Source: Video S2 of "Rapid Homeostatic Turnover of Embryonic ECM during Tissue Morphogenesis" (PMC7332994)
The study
The authors live-image fluorescently tagged basement membrane components in Drosophila embryos, from their first production onward, and combine this with mathematical modelling and labelling experiments to study how the levels of these extracellular matrix proteins are set.

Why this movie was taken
It follows two differently labelled collagen IV subunits in the same living embryo by confocal microscopy, to complement lower-resolution widefield imaging. Green (top panel) is ColIVα2-GFP-trap, the endogenous collagen IV α2 gene tagged with GFP. Magenta (bottom panel) is mScarlet-ColIVα1, a transgene driven by srpHemo-Gal4, which is expressed specifically in hemocytes, the major producers of collagen IV in embryos. Embryos are mutant for muscle myosin heavy chain (Mhc1), so they neither twitch nor hatch. Lateral view, stitched from tiled 50 µm Z-stacks taken every 15 min for 24 h. Clock in hours:minutes:seconds; the developmental stage at time zero is not stated for this movie. Scale bar 20 µm.

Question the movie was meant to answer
How do the amount and location of each collagen IV label, inside and outside hemocytes, behave over time?

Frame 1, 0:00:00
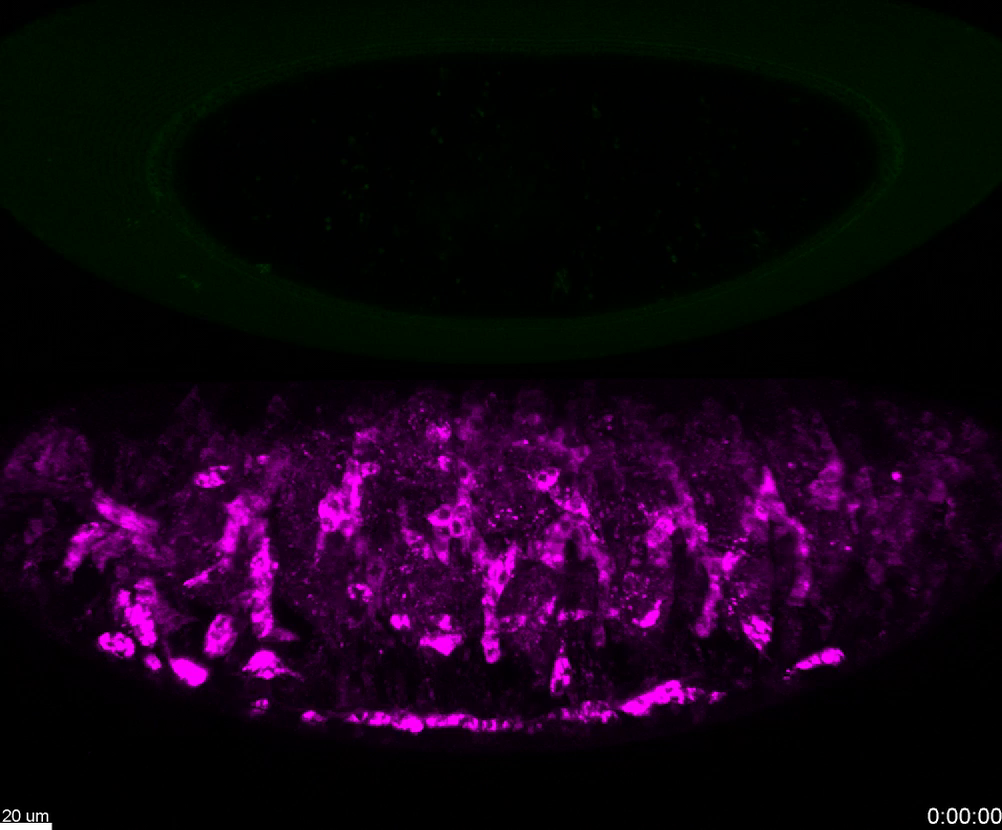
Drosophila hemocytes, the embryo's macrophages, disperse through the body while making most of its collagen IV. From other work, two α1 chains and one α2 chain form a trimer (PMC7252342), which is secreted and joins laminin made earlier, around nerve cord, muscles, gut and epidermis; without hemocytes the embryo lacks about 70% of its collagen IV (PMC5714436). The two labels differ in control: GFP reports α2 under its own gene's regulation, while mScarlet-α1 is produced by a hemocyte-specific Gal4 driver. Following both asks when each is made, whether it leaves the cells, and whether it accumulates in matrix. Without muscle myosin, the embryo stays still enough to track this.

At the start, hemocytes are already loaded with mScarlet-α1 and line the ventral side, so much of their dispersal has probably occurred. The label fills their cytoplasm around dark holes, consistent with ER excluding nuclei and perhaps phagocytic vacuoles. Segmentally repeated, branched streaks run dorsoventrally across the flank. They could be hemocytes packed between segments, or other cells in which the driver is active. Dimmer haze and puncta lie between the cells; these could be early secreted protein, cell fragments or out-of-focus hemocytes, and no continuous basement membrane is clear. α2-GFP shows only sparse specks above a weak background, partly from around the embryo. Endogenous α2 is therefore barely detectable, probably because the driver gave α1 a head start, though brightness cannot be compared between fluorophores.

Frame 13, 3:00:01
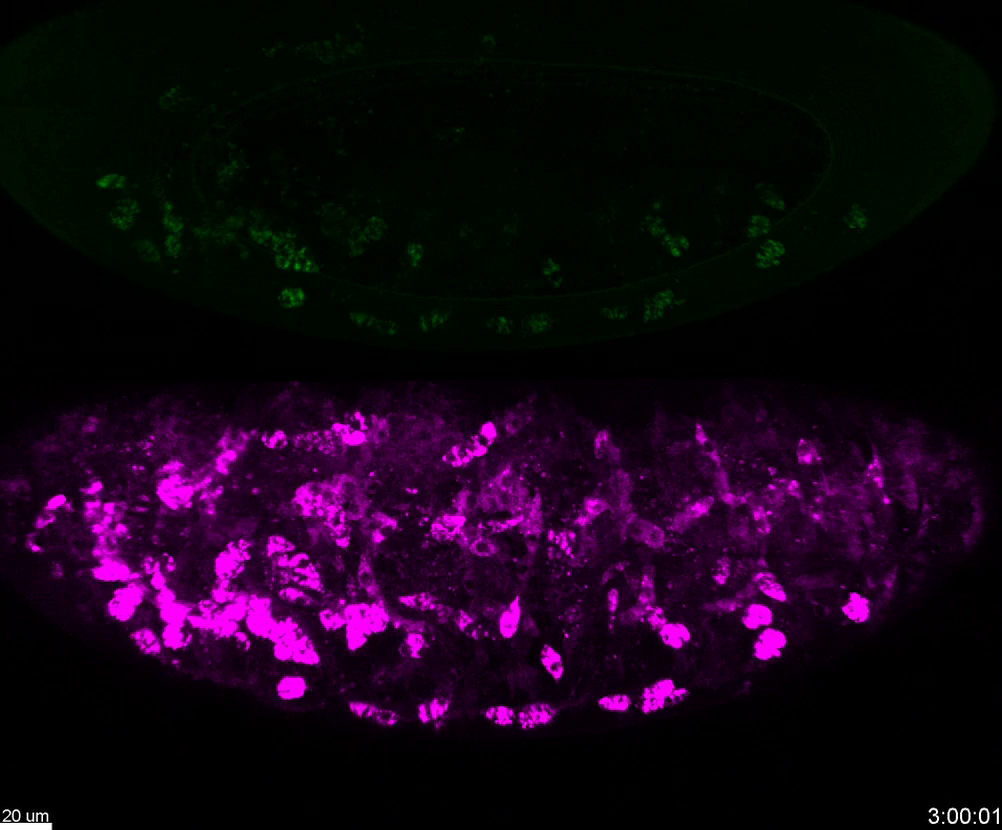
Hemocytes are switching on endogenous α2. α2-GFP is faint in a few cells by about 1 h, clear by 1.5 h, and stronger by 3 h, from the head along the ventral side to the tail. It lies in cells that also carry mScarlet-α1, so these hold both chains needed for a trimer, but only about a third of the mScarlet-rich cells clearly show it so far. It fills them as perforated patches, which fits protein in ER wrapped around nuclei and vacuoles. The stationary segmental streaks gain almost no α2-GFP and lose mScarlet contrast, so many of them are probably not collagen-producing hemocytes.

mScarlet-α1 also builds up in many cells, especially anteroventrally. Hemocytes keep moving: the continuous ventral row is largely gone by 0:15–0:45, then separate rounded cells line the ventral edge again by 1:15–1:30. A slight roll of the embryo could contribute, so not all of this need be migration.

From about 1.5 h a thin mScarlet-α1 line joins cells along the ventral edge. It could be cell processes, or the first matrix on the nerve cord, where collagen IV lies beneath midline hemocytes in other work (PMC5714436). α2-GFP outlines no organ yet, so α2 synthesis probably precedes detectable matrix assembly, though small amounts could already be secreted.

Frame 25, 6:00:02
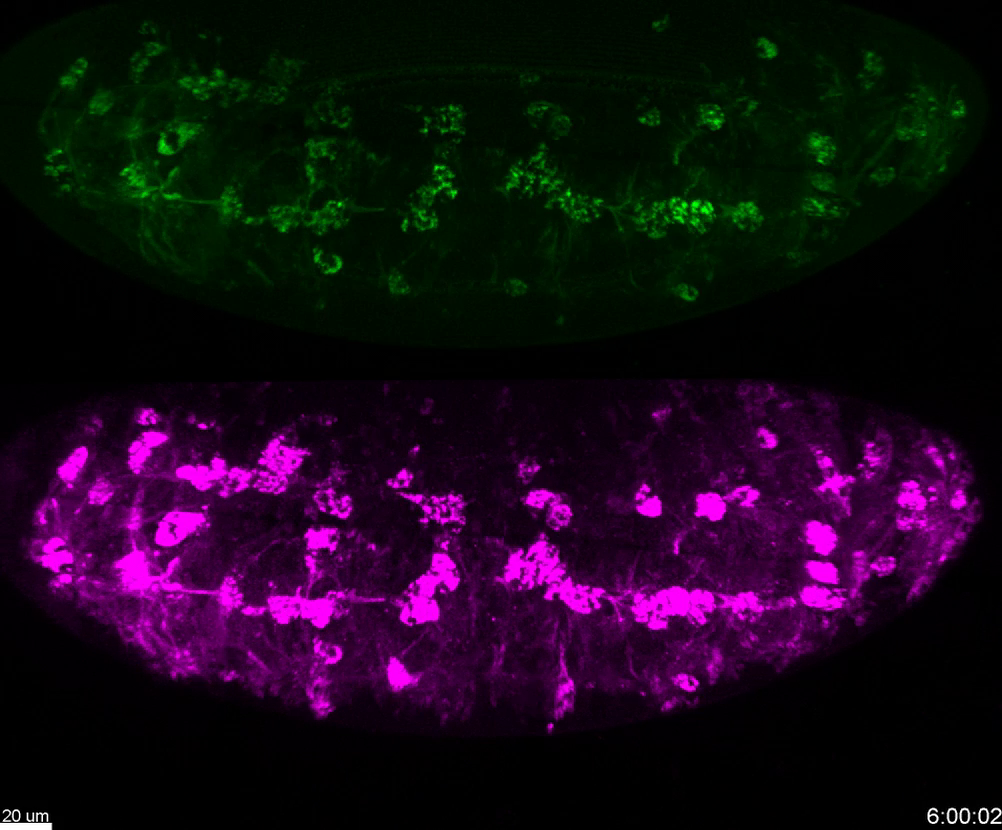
Collagen IV now probably begins to assemble into matrix while hemocytes keep making it. α2-GFP strengthens and spreads to more of the mScarlet-rich hemocytes, from about a third at 3 h to over four-fifths by 6 h, and still fills them as perforated patches. From about 4.5–5 h it also marks thin lines between them, and by 6 h fine strands curve through the anteroventral region and tail. mScarlet-α1 marks many of the same tracks, as expected if trimers containing both chains are leaving the cells and binding laminin-rich surfaces, probably of muscles and nerve cord. The straight lines joining ventral hemocytes could be cell processes, or matrix on the nerve cord's surface; in other work, hemocytes lay collagen IV there and leave puncta that grow into fibrils (PMC5714436).

The signal inside hemocytes does not drop as these strands appear, so synthesis probably keeps pace with secretion.

From about 4.25 h the ventral hemocyte row moves onto the flank together with its neighbours, by about 30 µm, and cells appear beyond it. The embryo is probably rolling and turning its ventral midline toward the viewer, so this shift is not migration. Rolling also changes which tissue is in view, so the fading dorsal mScarlet-α1 haze need not mean protein loss.

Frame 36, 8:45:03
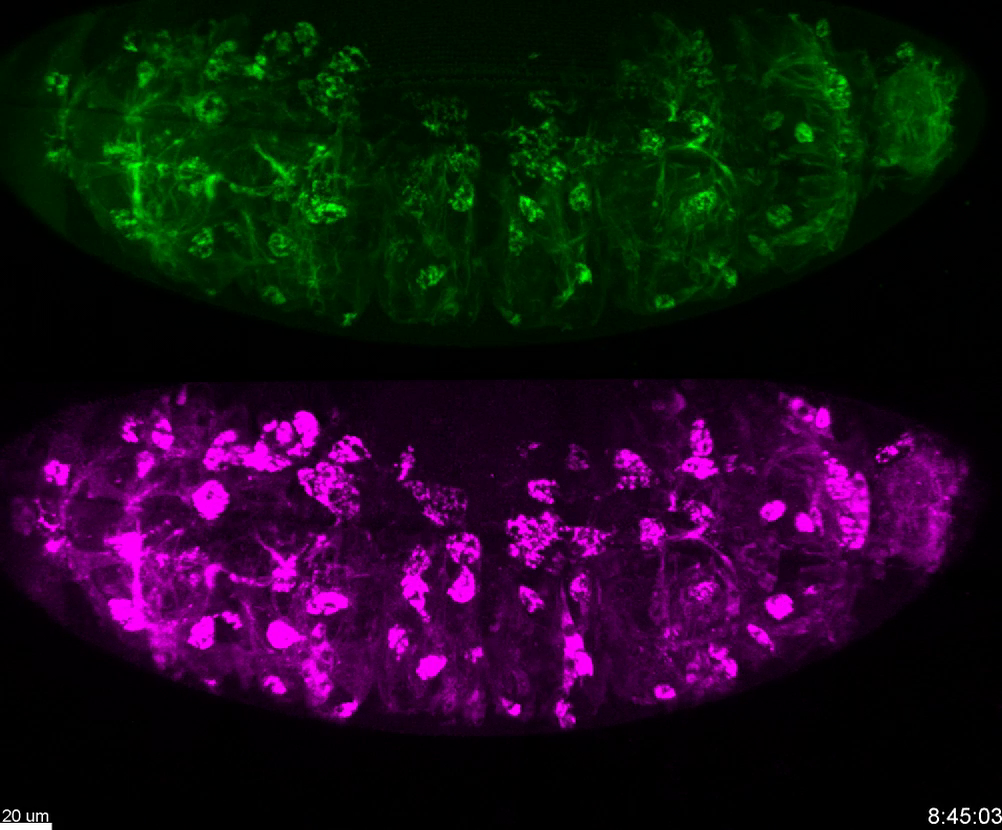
Collagen IV is now accumulating outside the hemocytes, probably as trimers secreted and captured by maturing basement membranes. α2-GFP spreads from a few strands into arcs and fine meshes around deeper tissues, its matrix signal about doubles, and by 8:45 the brightest anterior strands rival the hemocytes. mScarlet-α1 marks many of the same structures, including a fibrous patch at the tail that appears by 6:30–7 h, but its matrix signal rises only until about 7 h and then levels off. The two matrix pools therefore begin to part here. Endogenous, unlabelled α1 may be supplying a growing share of the trimers. Regular clefts, about 40–50 µm apart, also open across the body wall and notch its edge, so they are probably folds between segments.

Hemocytes still retain both labels, and their α2-GFP even rises, so export has not emptied their stores; continued synthesis would explain this. The former ventral midline row, now in mid-view, breaks into scattered cells and smaller groups, some more speckled, perhaps because vacuoles divide their ER.

Most of the rolling shift happens before about 7 h, so rolling alone poorly explains the later rise in matrix signal. The straight posterior line fades after 7 h while curved strands gain contrast. It may have been cell processes, or a structure that was remodelled or left the imaged depth.

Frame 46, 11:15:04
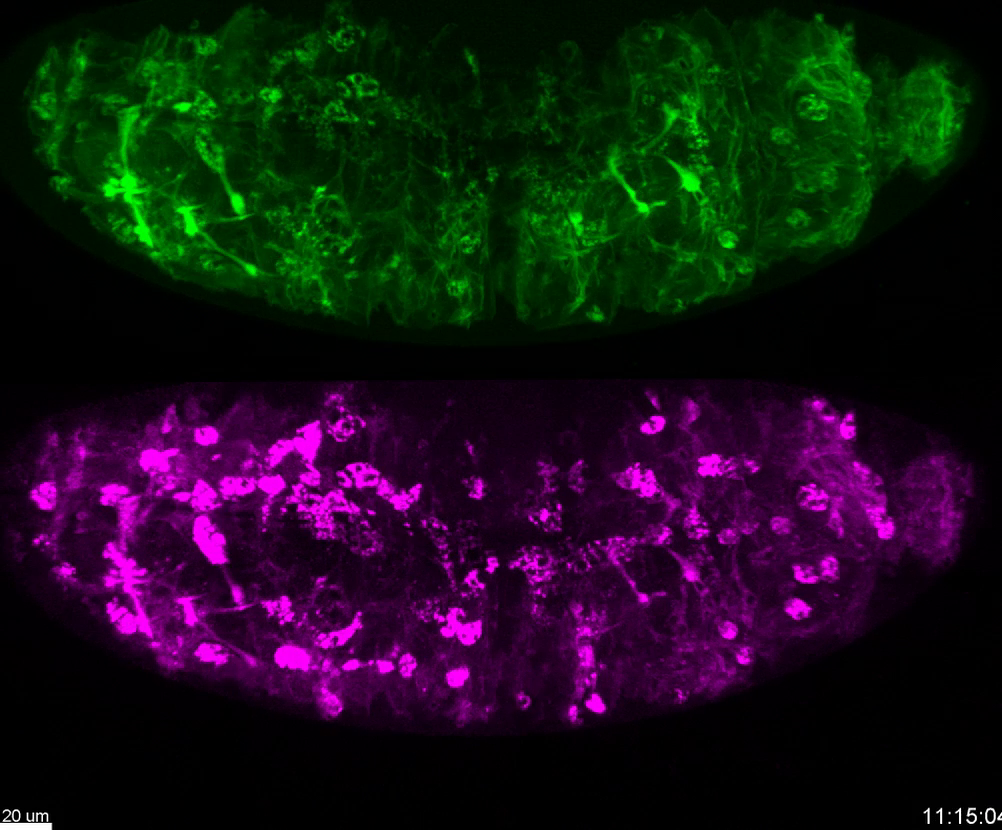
Matrix is overtaking hemocytes as the main place where collagen IV is seen. α2-GFP now shines brightest in extracellular-looking strands and nodes. They sharpen between about 9:15 and 10:45, first anteriorly and by 10:00 in a posterior group, and fine meshes spread over the flank and tail. The matrix probably retains trimers faster than it loses them. The nodes could be muscle attachments or nerve branch points. The straight strands suggest tension, though without muscle myosin it would have to come from tissue movement.

Hemocytes have not been emptied of α2-GFP. They exceed their surroundings by as much as at 8:45, but the matrix around them has brightened enough to make many inconspicuous. Synthesis and export in them are probably near balance.

mScarlet-α1 marks the main strands too, but its matrix signal hardly rises while α2-GFP's climbs by about half, and most of its bright signal remains inside hemocytes. Dilution of labelled α1 by unlabelled endogenous α1 could explain this, as could surplus α1 that lacks α2 and is retained in ER or lysosomes.

Along the former midline row, hemocyte patches thin into speckled chains by 10:00, as cells flatten, overlap or possibly fragment.

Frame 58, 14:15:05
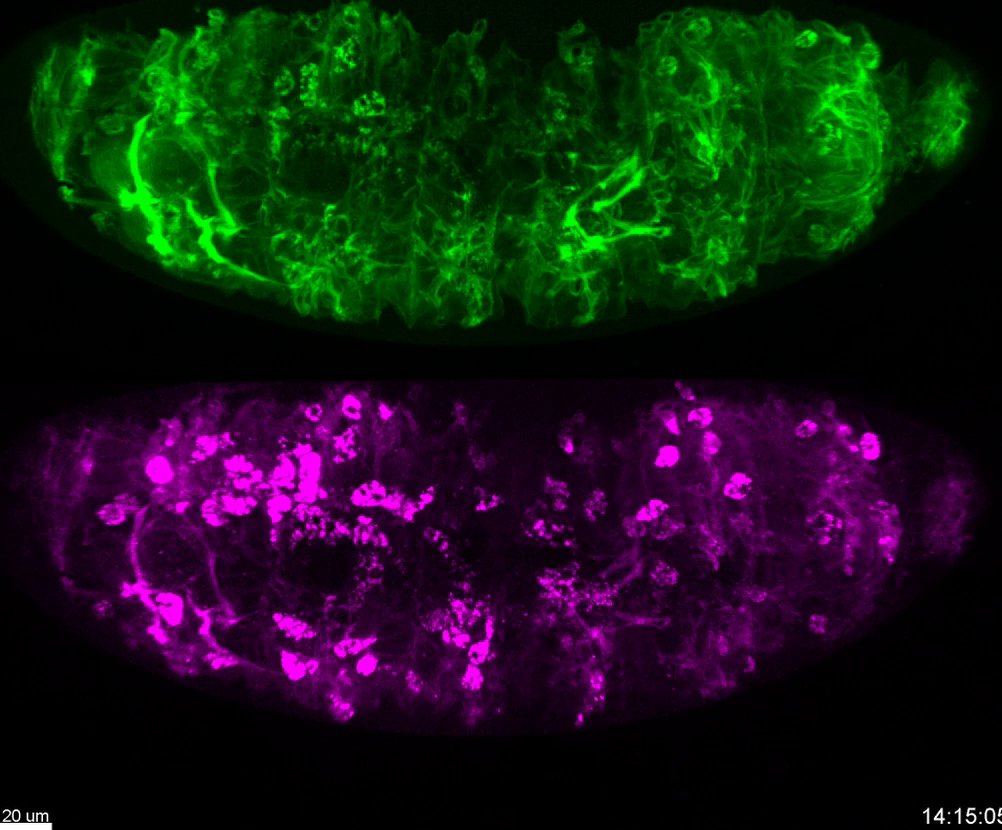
Basement membranes keep gaining collagen IV, but mScarlet-α1 no longer shares the gain. Around 11:15–11:30 the tissue shifts, the tail pulls in, and matrix signal of both labels dips; this probably reflects depth or position rather than loss. α2-GFP then rises steadily across the flank and head and in tail strands, as thickening bands and denser meshes around rounded organs. Secretion into matrix therefore probably still exceeds loss. Matrix mScarlet-α1 stays roughly level in mid-body, weakens in the anterior arc after about 13:15, and falls by about a quarter at the tail, so labelled trimers may now be lost faster than they arrive.

The anterior strands broaden and bend into arcs. Posteriorly, separate strands link by about 11:45–12:45 and then become a fork with paired, nearly parallel edges. These could be the two walls of a tube, perhaps a Malpighian tubule, or neighbouring muscle sheaths. This curvature weakens my suggestion that the strands are under tension.

One mScarlet-α1-rich hemocyte sits on an anterior strand until 14:00, changing shape, and is gone from it by 14:15, when a bright cell appears beside a neighbouring strand. The first strand remains, which supports matrix over a cell process.

Bright mScarlet-α1 hemocytes now cover about a third less area than at 11:15, especially ventroposteriorly, while an anterodorsal group persists. Most of those left still hold α2-GFP above their surroundings, though strands outshine it.

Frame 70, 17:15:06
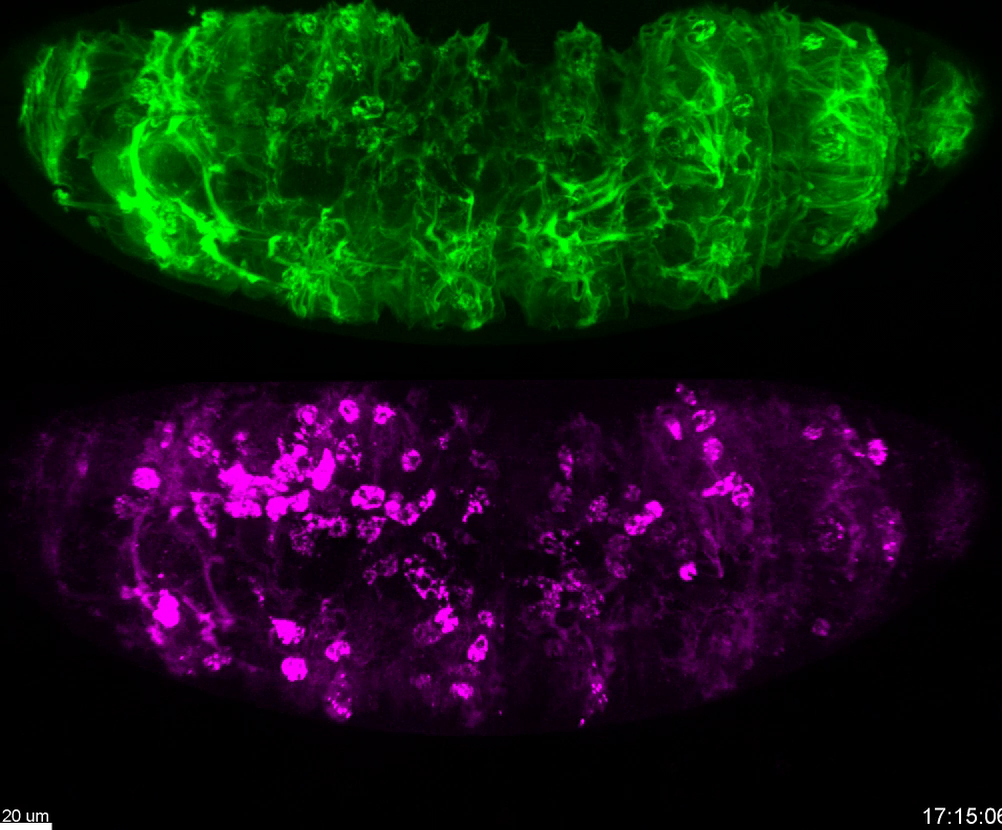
The matrix pools of the two labels move further apart: α2-GFP is retained or still rising, while mScarlet-α1 declines. α2-GFP broadens into bright anteroventral bands and denser flank meshes, yet mScarlet-α1 fades from the anterior arcs, posterior fork and tail. The most anterior arc loses about a third of its mScarlet-α1 in these 3 h. Collagen IV is probably turning over, with lost mScarlet-α1 trimers replaced by trimers carrying unlabelled endogenous α1. Companion work in the same study put the half-life at about 4 h by photoconversion, which fits, as does about 6 h from modelling (PMC7988239). Bleaching of mScarlet could contribute; bright hemocytes do not exclude it, because they may keep making new protein.

The labelled source is also shrinking: the area of bright mScarlet-α1 hemocytes falls by about a quarter. The driver peaks early in stage 17 according to the companion work, so waning supply is a likely cause. Cells that keep mScarlet-α1 mostly still hold α2-GFP too, so they have not stopped carrying either chain. In mid-body, below the anterodorsal group, the speckled chain resolves into separate, rounded, perforated cells by about 16:15–17:15, which weakens my fragmentation idea.

The α2-GFP fork changes into several parallel bands, mostly from 15:15 on, probably because the underlying organ moves. The hemocyte beside the anteroventral strands at 14:15 is missing at 14:45–15:15, and a bright cell is there by 15:45. The strands persist throughout, still favouring matrix.

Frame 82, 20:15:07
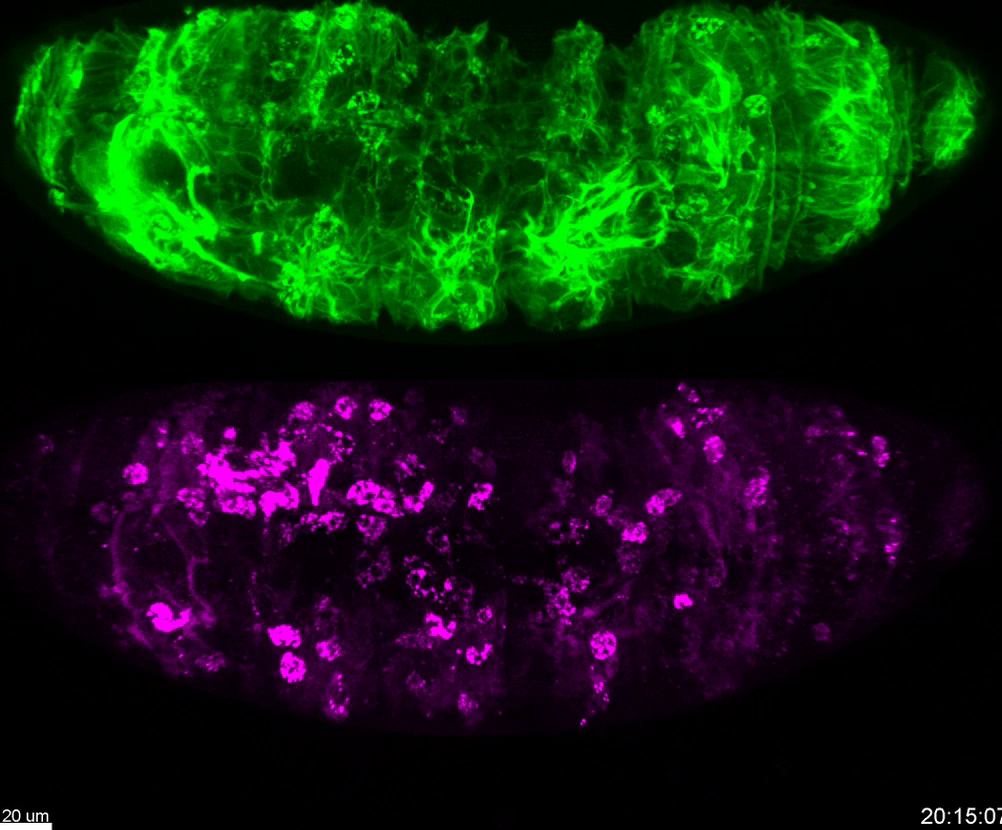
Basement membranes still gain α2-GFP, but unevenly, so net collagen IV deposition probably depends on local binding or loss as well as supply. Between about 17:45 and 18:45 the posterior bands thicken into a splayed fan, and the anteroventral bands widen and merge throughout. Saturation there hides how much they gain. So many splaying bundles weaken my Malpighian tubule idea, and sheaths or folds around abnormal muscle are more likely.

Matrix mScarlet-α1 keeps falling, including at the head and tail tips, with the decline continuing in the most anterior arc. It still traces the anterior arcs, which shift forward in both labels, and a thin line within the fan, so the two subunits still share structures.

Hemocytes are now more settled, and many can be followed in place. Several lose mScarlet-α1 and look more perforated, suggesting slowing synthesis, export, degradation or bleaching. Some hemocytes still show α2-GFP as perforated cells, but bright matrix around them makes others hard to judge. They could still be feeding the matrix. The fat body may add unlabelled α1 with α2; in other work it makes collagen IV late in embryogenesis (PMC5714436).

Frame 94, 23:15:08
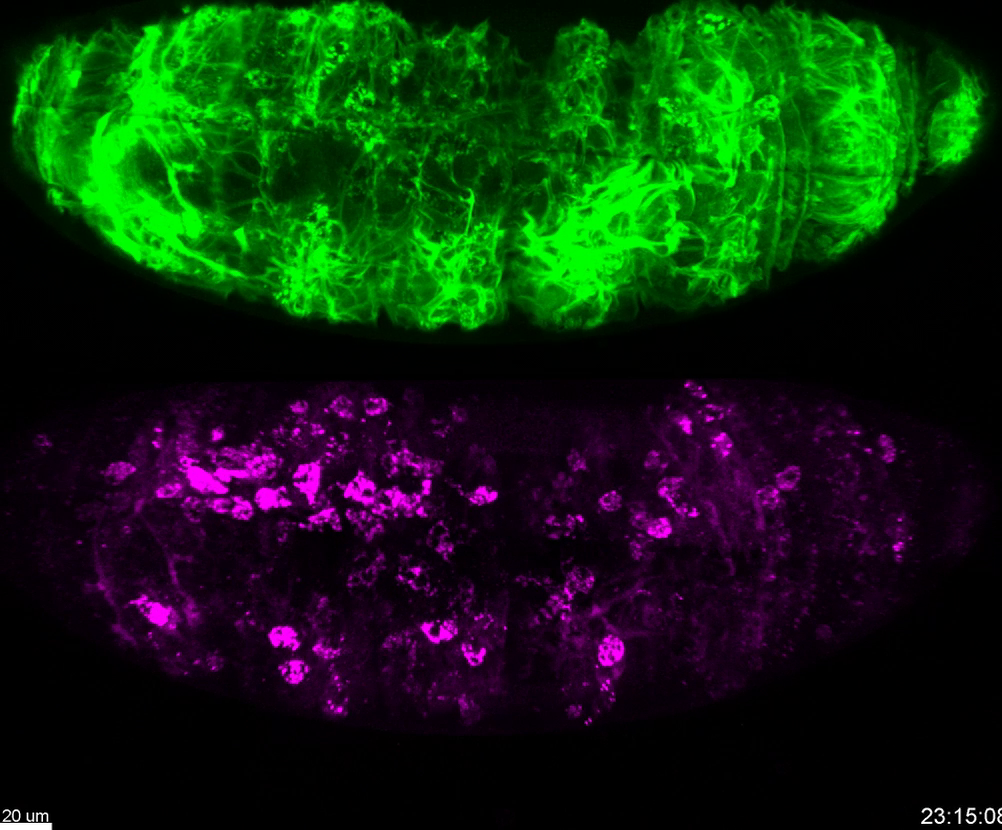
Basement membranes now mostly add α2-GFP to a layout that is already set, so deposition probably still slightly exceeds loss. The posterior fan fills in and the anteroventral bands merge further, but both are close to saturation, so I cannot tell whether the gain is levelling off there. The unsaturated posterior meshes still brighten by over a tenth in these 3 h.

Matrix mScarlet-α1 keeps fading. The anterior arcs become faint traces that still move forward with the matching α2-GFP arcs, and thin lines remain in the fan. Neighbouring hemocytes shift forward too, so the tissue is probably carrying matrix and cells together.

Most other hemocytes hold position while their shapes change. One small bright cell behind the fan wanders and is gone by 22:45, so motility has not stopped everywhere. Several flank cells dim into speckles, whereas the anterodorsal group stays bright. This uneven loss suggests cell-specific differences in synthesis, export or degradation, though bleaching could add to it. Most cells that keep bright mScarlet-α1 also hold α2-GFP above their surroundings. Their continued secretion could therefore explain at least part of the α2-GFP rise; another source could add to it, and this movie cannot separate them.

